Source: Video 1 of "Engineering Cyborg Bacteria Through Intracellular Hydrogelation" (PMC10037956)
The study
The authors infuse Escherichia coli with PEG-diacrylate hydrogel components by one freeze-thaw cycle, crosslink the polymer inside the cells with UV-A light, treat with carbenicillin, and compare the hydrogelated bacteria with unmodified ones in several assays.

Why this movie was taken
It belongs to a set of four live recordings comparing untreated and hydrogelated cells of two strains, BL21(DE3) and MG1655. The supplement lists Video 1 as real-time tracking of wild type (non-hydrogelated) BL21(DE3). The link between this file and that number rests on the file's caption; nothing in the frames states strain or treatment, so a hydrogelated sample or the other strain cannot be fully excluded. Single panel, greyscale transmitted light, no fluorescent marker visible. 100 frames covering about 5 s in total (about 0.05 s per frame); no clock is printed. The white bar is probably the 5 µm scale bar given for the matching figure panel.

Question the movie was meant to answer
Do the individual bacteria move over these few seconds, and if so, how?

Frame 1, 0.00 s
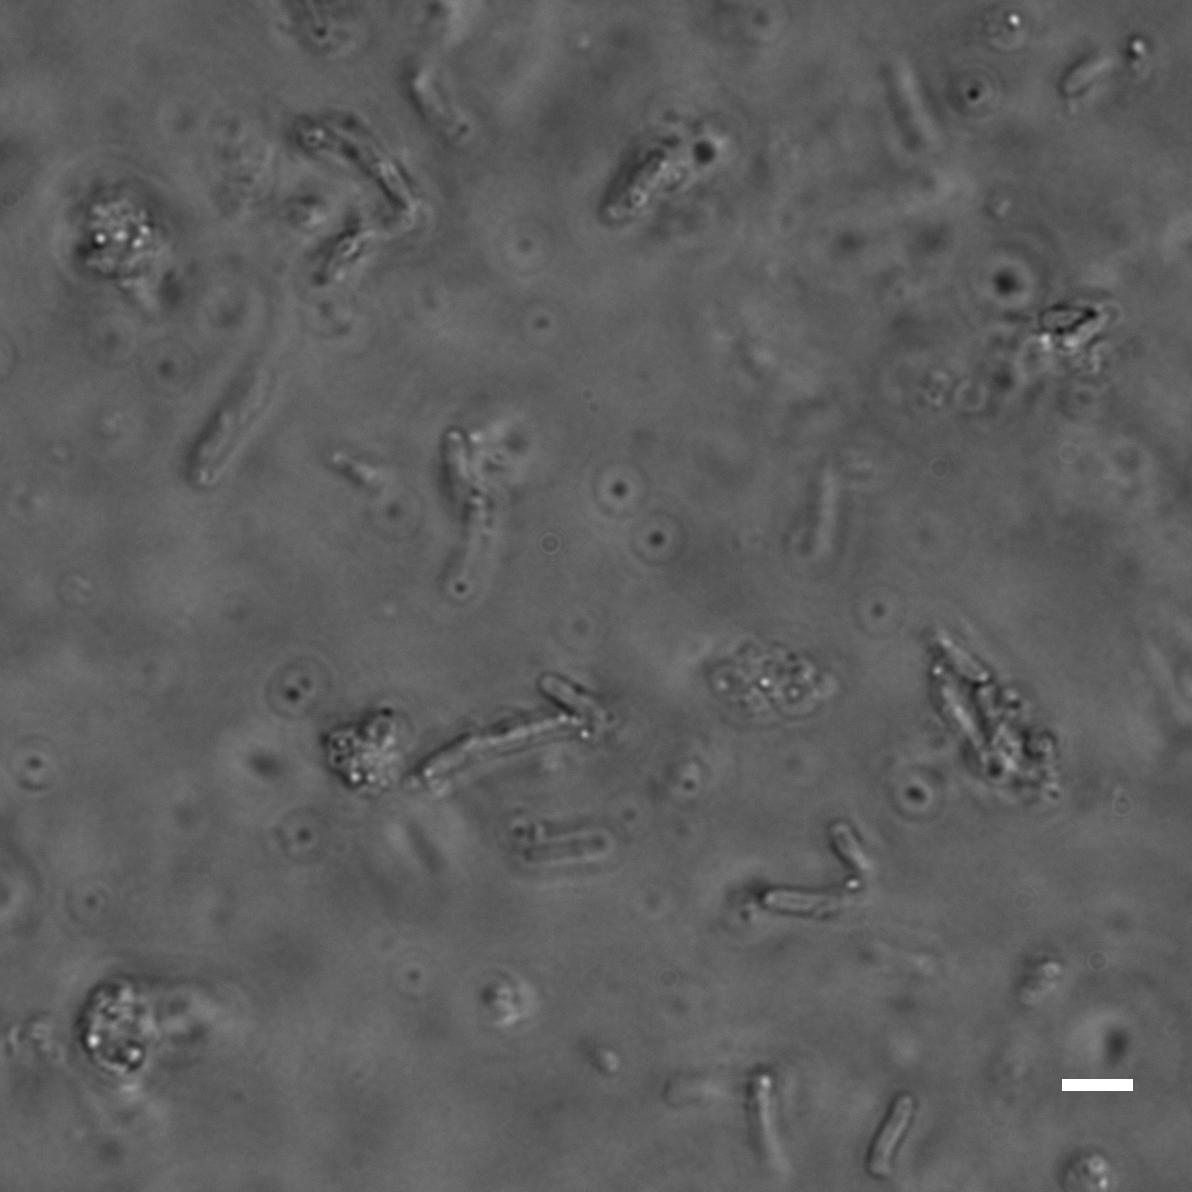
This suspension of Escherichia coli is being tested for how its cells move. Each rod is a cytoplasm held inside inner membrane, peptidoglycan wall and outer membrane. Motile E. coli swim by turning flagella with proton-driven rotary motors, typically at 10-30 µm/s, fast enough to cross this roughly 80 µm field within the movie. B-lineage strains, however, lack the flagellar biosynthesis genes fliY-R and are non-motile (PMC3446290); BL21(DE3) belongs to that lineage. A cell without working flagella should only jitter and turn by Brownian motion, drift with the fluid, or stay stuck to glass. Hydrogelation crosslinks a polymer through the cytoplasm, so the comparison asks whether this changes cell movement.

Single rods lie at many angles and depths, some sharp and others blurred above or below focus, so at least part of the population is suspended in liquid. Many are about 5-6 µm long if the bar is 5 µm, which is long for E. coli. Others meet end to end or at an angle, perhaps unseparated sisters or adhering neighbours. Granular clumps and tiny particles are probably aggregated or lysed cells and debris; they do not identify the treatment. Flagella are too thin to see here, and one frame cannot show which cells are moving or alive.

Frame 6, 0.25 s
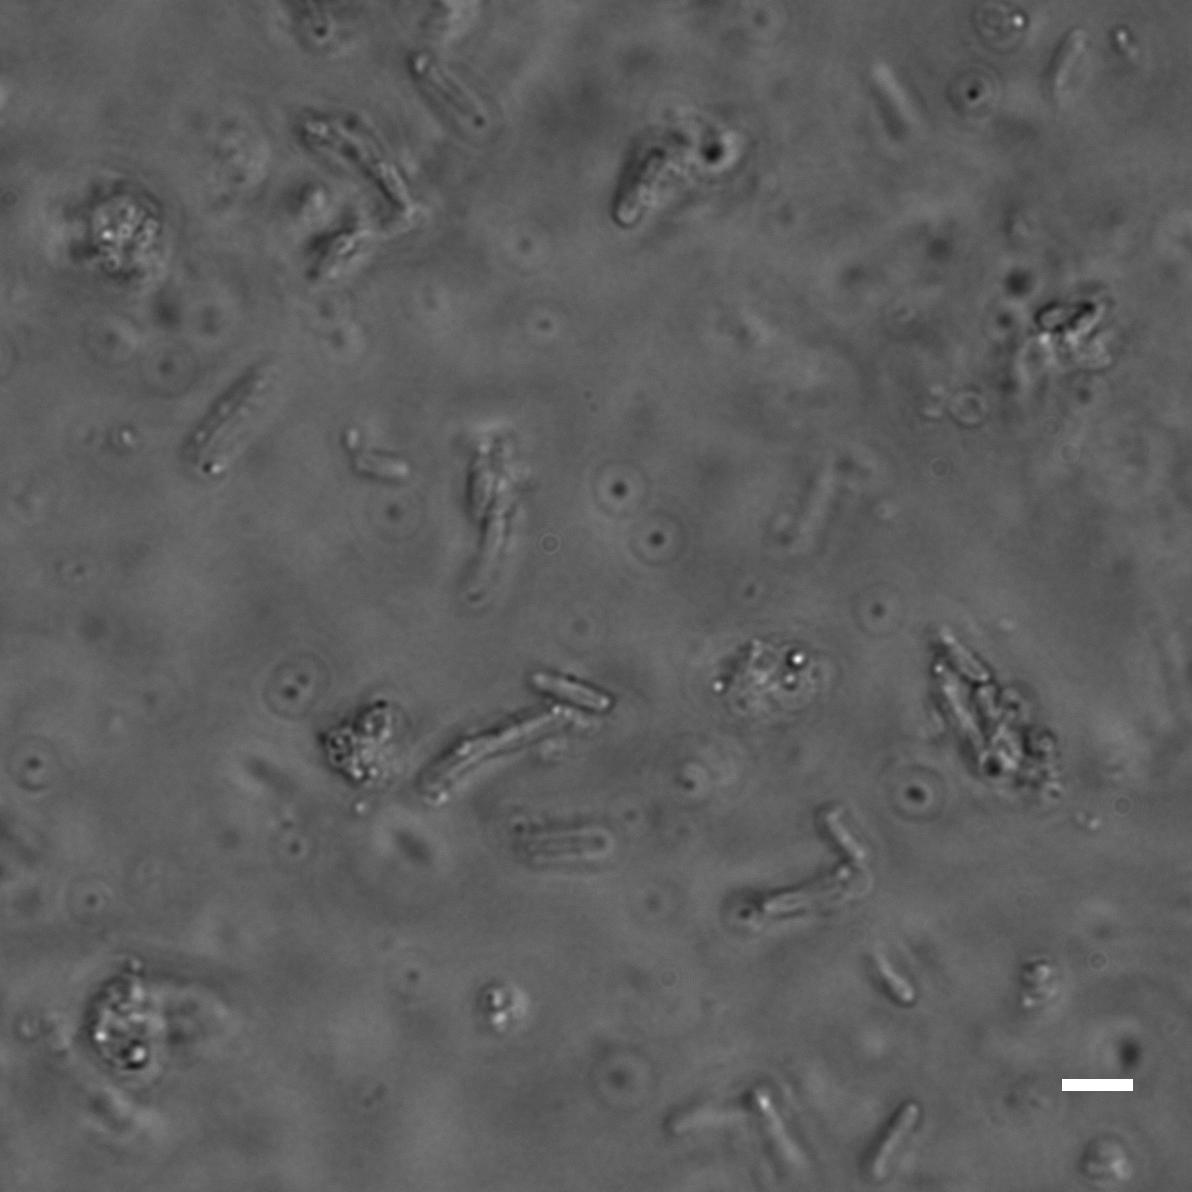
Cells here are jittering and turning without a sustained run. The oblique rod near the upper right edge swings about 30° steeper while its centre shifts only about 1 µm; a swimmer at typical *E. coli* speed would cover 2.5-7.5 µm. Neighbouring rods shift in different directions, arguing against one shared flow. Some sharpen as they tilt or change depth, including a short rod that enters focus below the V-shaped pair.

Random collisions with water molecules probably drive much of this. The swing is spread over several frames, at up to about 15° per frame, yet that is still faster than I would expect for free rotation of a 4-5 µm rod. Out-of-plane tilt can exaggerate it; local flow, flagellar activity or a longer true frame interval remain possible.

The V-shaped pair changes pose but stays joined, consistent with a flexible contact. The rod-bearing clump at right barely moves, probably because of its size or attachment to glass.

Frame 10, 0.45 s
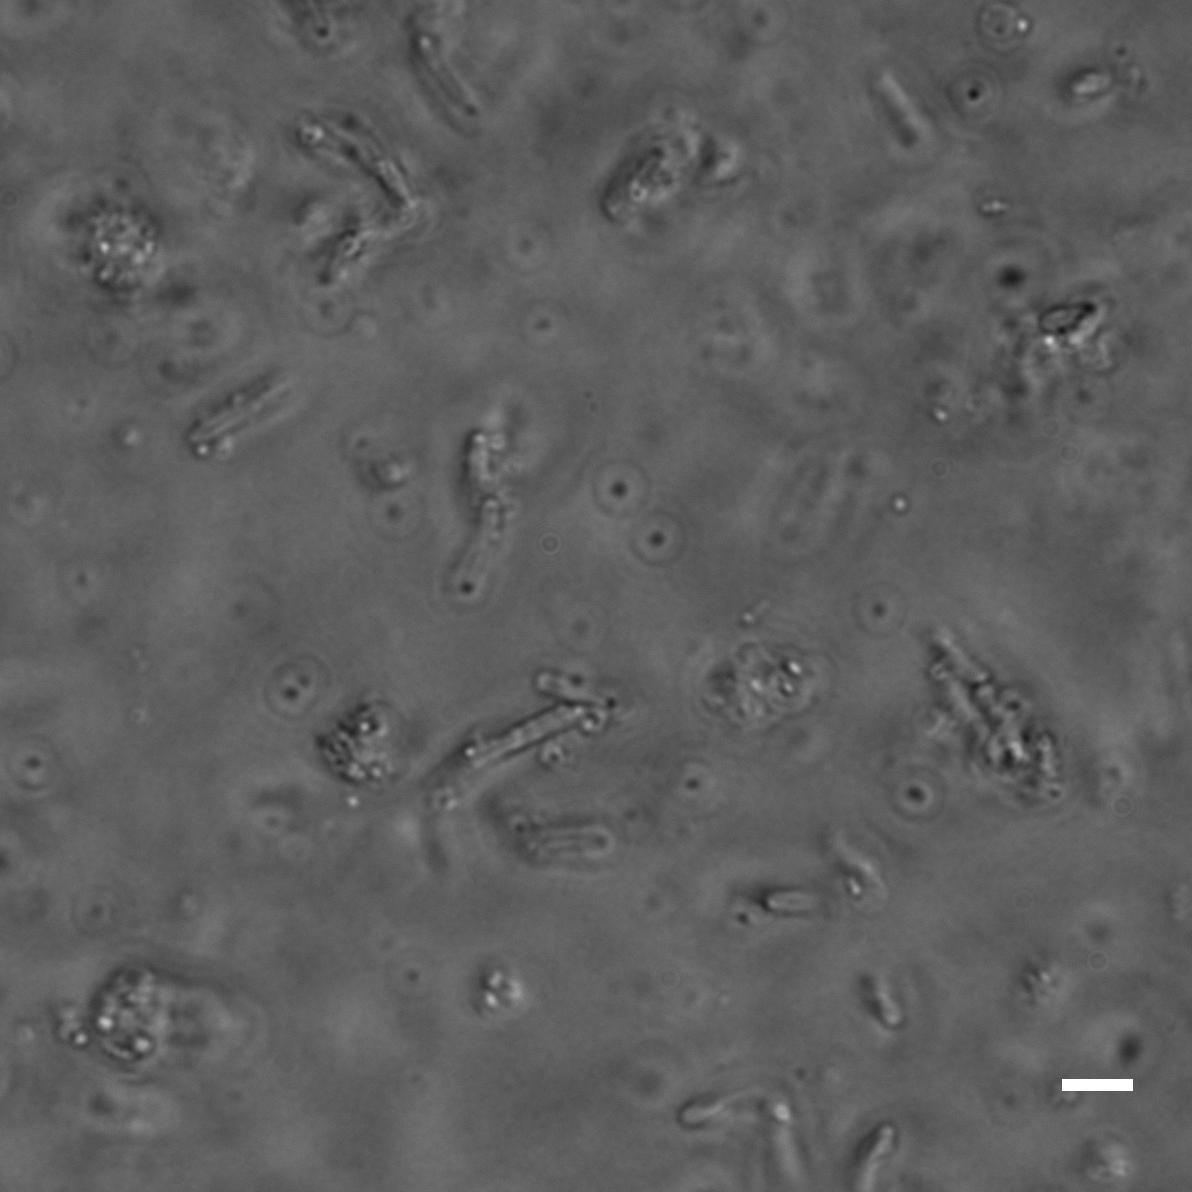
The free rods are still wandering and tumbling in place, as expected if water collisions, not flagella, move them. The rod near the upper right edge now turns back toward horizontal, reversing its earlier swing. It changes over several frames and ends as a short oval, so much of the apparent turn is probably its long axis tilting out of the focal plane. Its centre moves only about 2 µm in 0.2 s, near typical swimming speed, but without a sustained run along its axis. The small rod left of centre sharpens, then nearly vanishes with little sideways travel, also consistent with tilting or a change in depth.

The joined rods below the central chain shift in angle, as if hinged at their poles. The V-shaped pair now shows a gap, but the small bright granule that lay between its poles at the start is still there. The contact may have broken, or the joined ends may simply have tilted out of focus around it. Large clumps stay nearly in place, arguing against strong bulk flow. Weak flagellar activity cannot be excluded.

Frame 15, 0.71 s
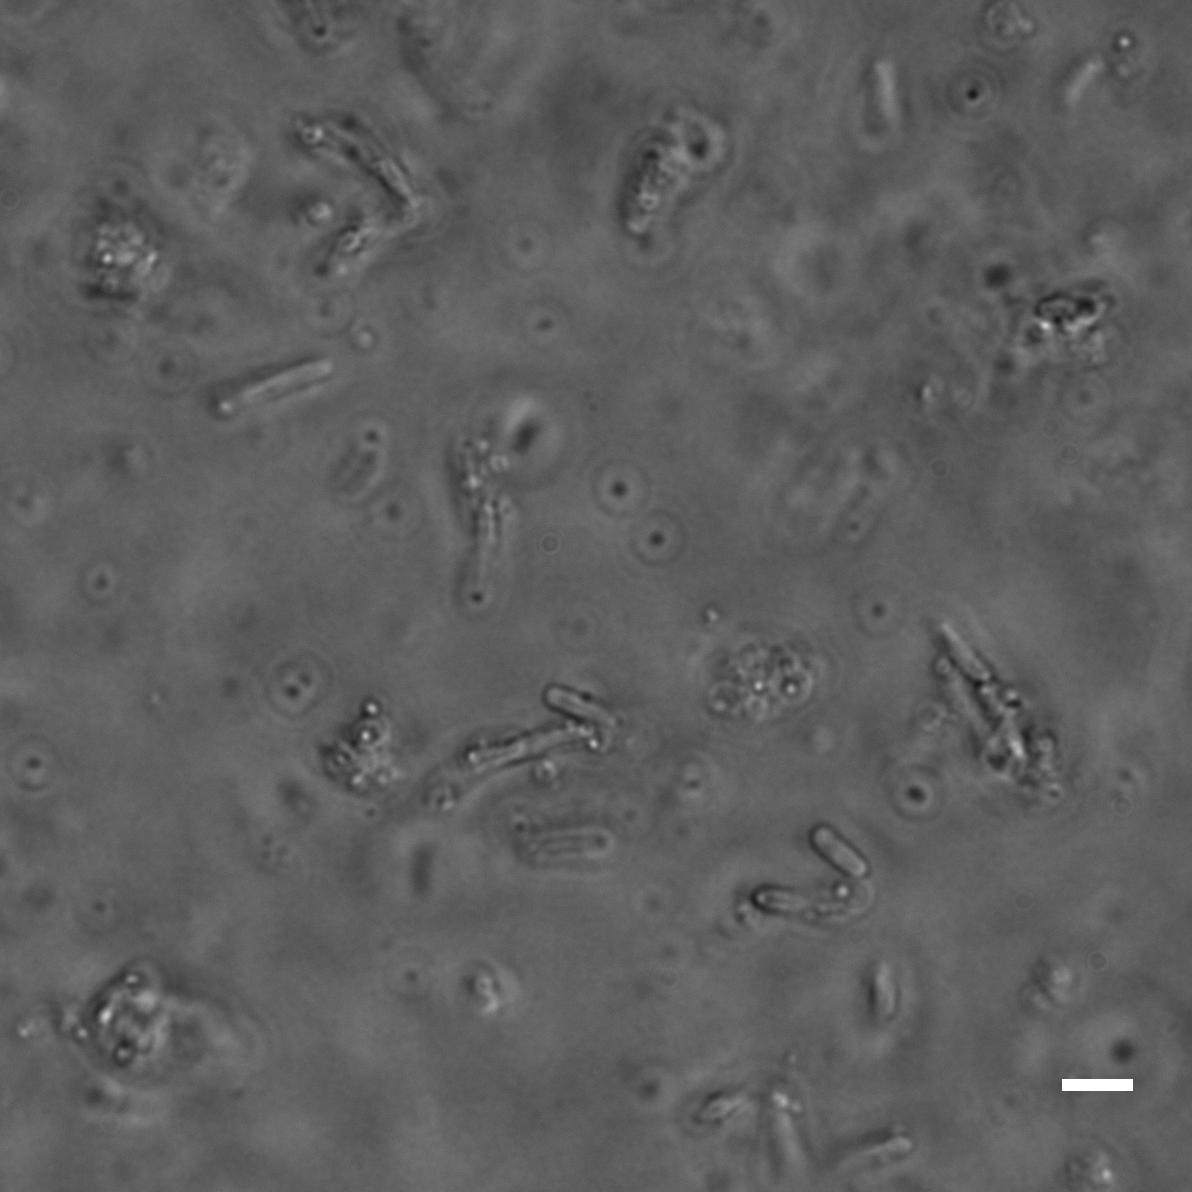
The free rods keep turning and shifting in different directions, with no clear run, so random wandering still fits best. The lowest single rod swings from steep to nearly horizontal over several frames, while the small rod left of centre passes through vertical and tips the other way. The long rod at left shifts about 3 µm, partly along its axis and mostly in the last two or three frames. That could be a brief push, but it also turns and levels into focus.

Water collisions alone should move a rod this size only about 0.5 µm in 0.26 s. Several cells exceed that or turn unexpectedly fast, so the true frame interval may be longer than stated, with local flow or flagellar activity as alternatives.

The V-shaped pair's gap has closed: its second rod sharpens and the cells again meet, so the earlier gap was probably defocus, not separation. The large kinked chain at upper left barely moves and may be stuck to glass.

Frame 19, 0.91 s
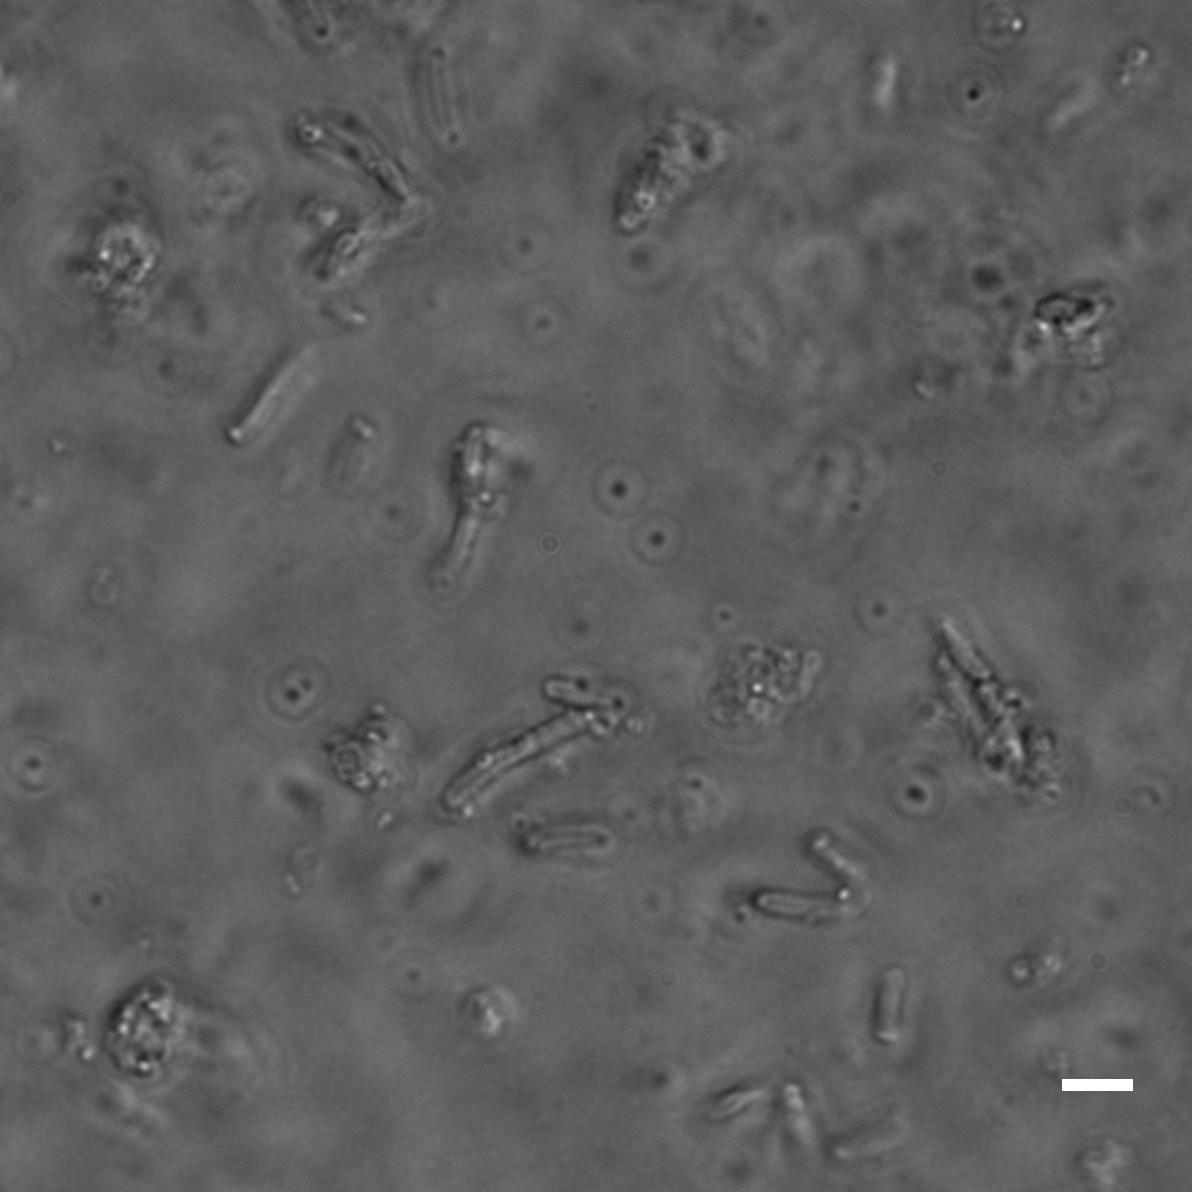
The free cells are still reorienting without swimming. The long rod at left turns about 30° steeper over three or four frames and then nearly stops, while its centre moves only about 1 µm. This near-pivot weakens the earlier suggestion of a brief push along its axis, since a swimmer should translate. Its upper end blurs last, so the cell is probably also tilting out of focus.

If this rod is really about 8 µm long, water collisions should turn it only a few degrees in 0.2 s. Longer true intervals could explain the excess, as could a scale bar shorter than 5 µm, since smaller rods turn much faster. Local flow or weak flagellar activity also remain possible.

In the central chain, the lower rod swings sideways while staying joined to its neighbour, as if at a flexible polar contact. The V-shaped pair also changes angle without separating. The chain below levels into focus, and the rod at the top edge, present since the start but faint in the last frame, comes back into view, probably by changing depth or tilt. The large kinked chain stays put.

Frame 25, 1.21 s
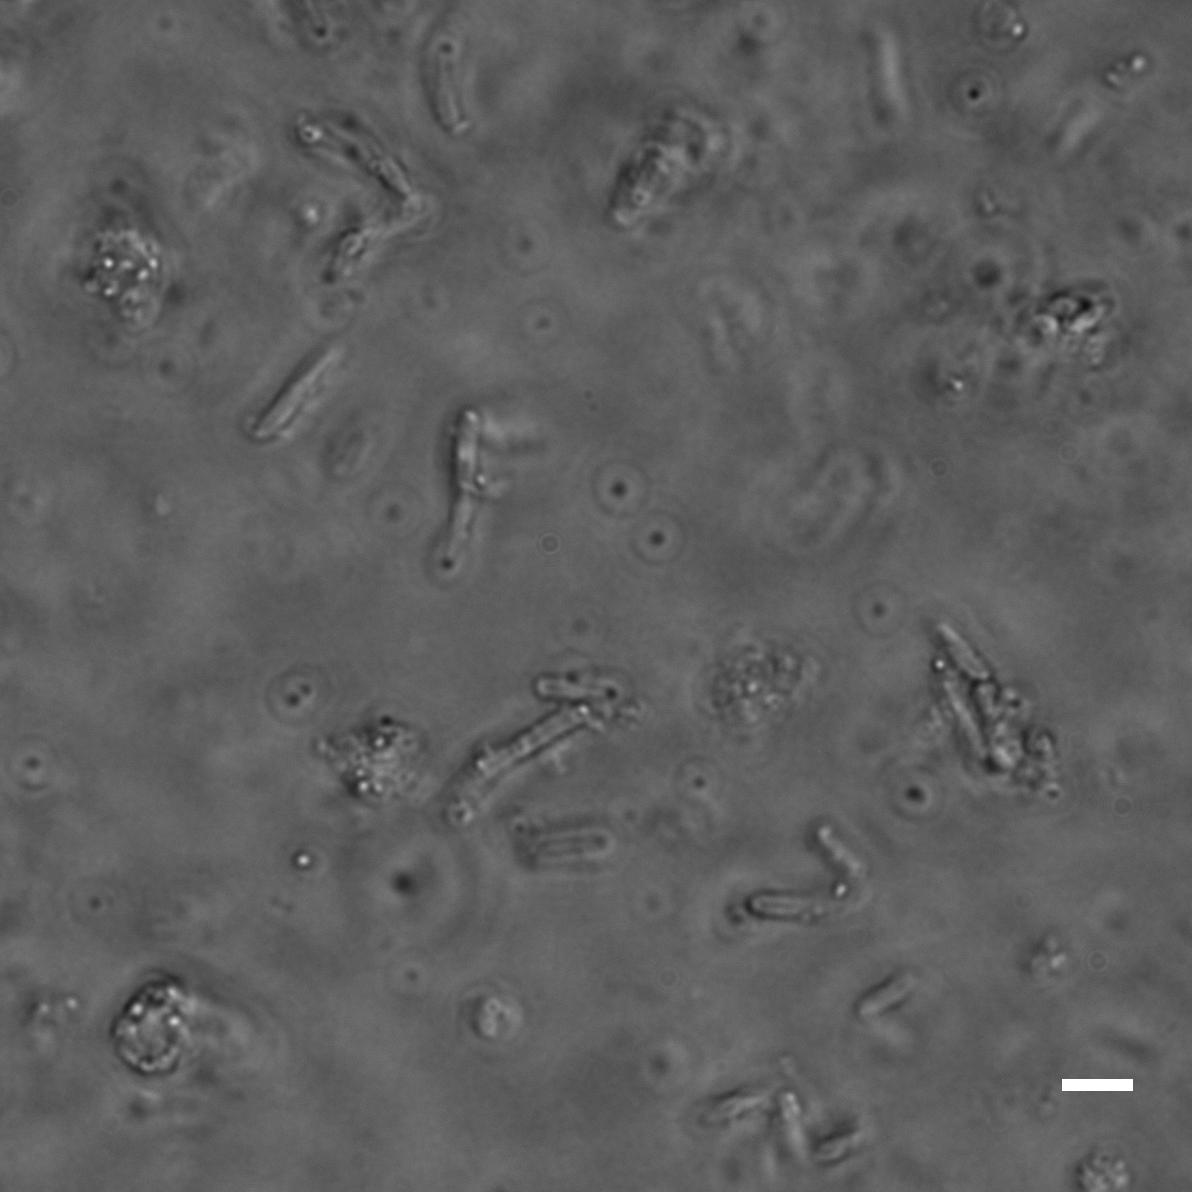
The free rods again turn back and forth without a net run, as expected for randomly driven cells rather than swimmers. The long rod at left first swings flatter, then returns to nearly its starting angle. Meanwhile its centre creeps about 2 µm, obliquely to its axis and spread over several frames, unlike the lengthwise thrust of a flagellated cell. The short rod below the V-shaped pair turns roughly 55°, with a partial reversal on the way, yet moves only about 1 µm. The blurred rod near the bottom edge shortens into an oval, probably tilting on end.

The central chain bends further at its joint, then straightens as its upper cell comes into focus. The cells stay connected, which supports a flexible polar contact, though their membranes and walls could still be either continuous or merely adhering.

The granular clump beside the lower chain changes outline as its granules shift, probably by turning or loosening slightly. The kinked chain stays fixed. Passive motion remains the best reading, but weak flagellar activity and the unexplained speed are unresolved.

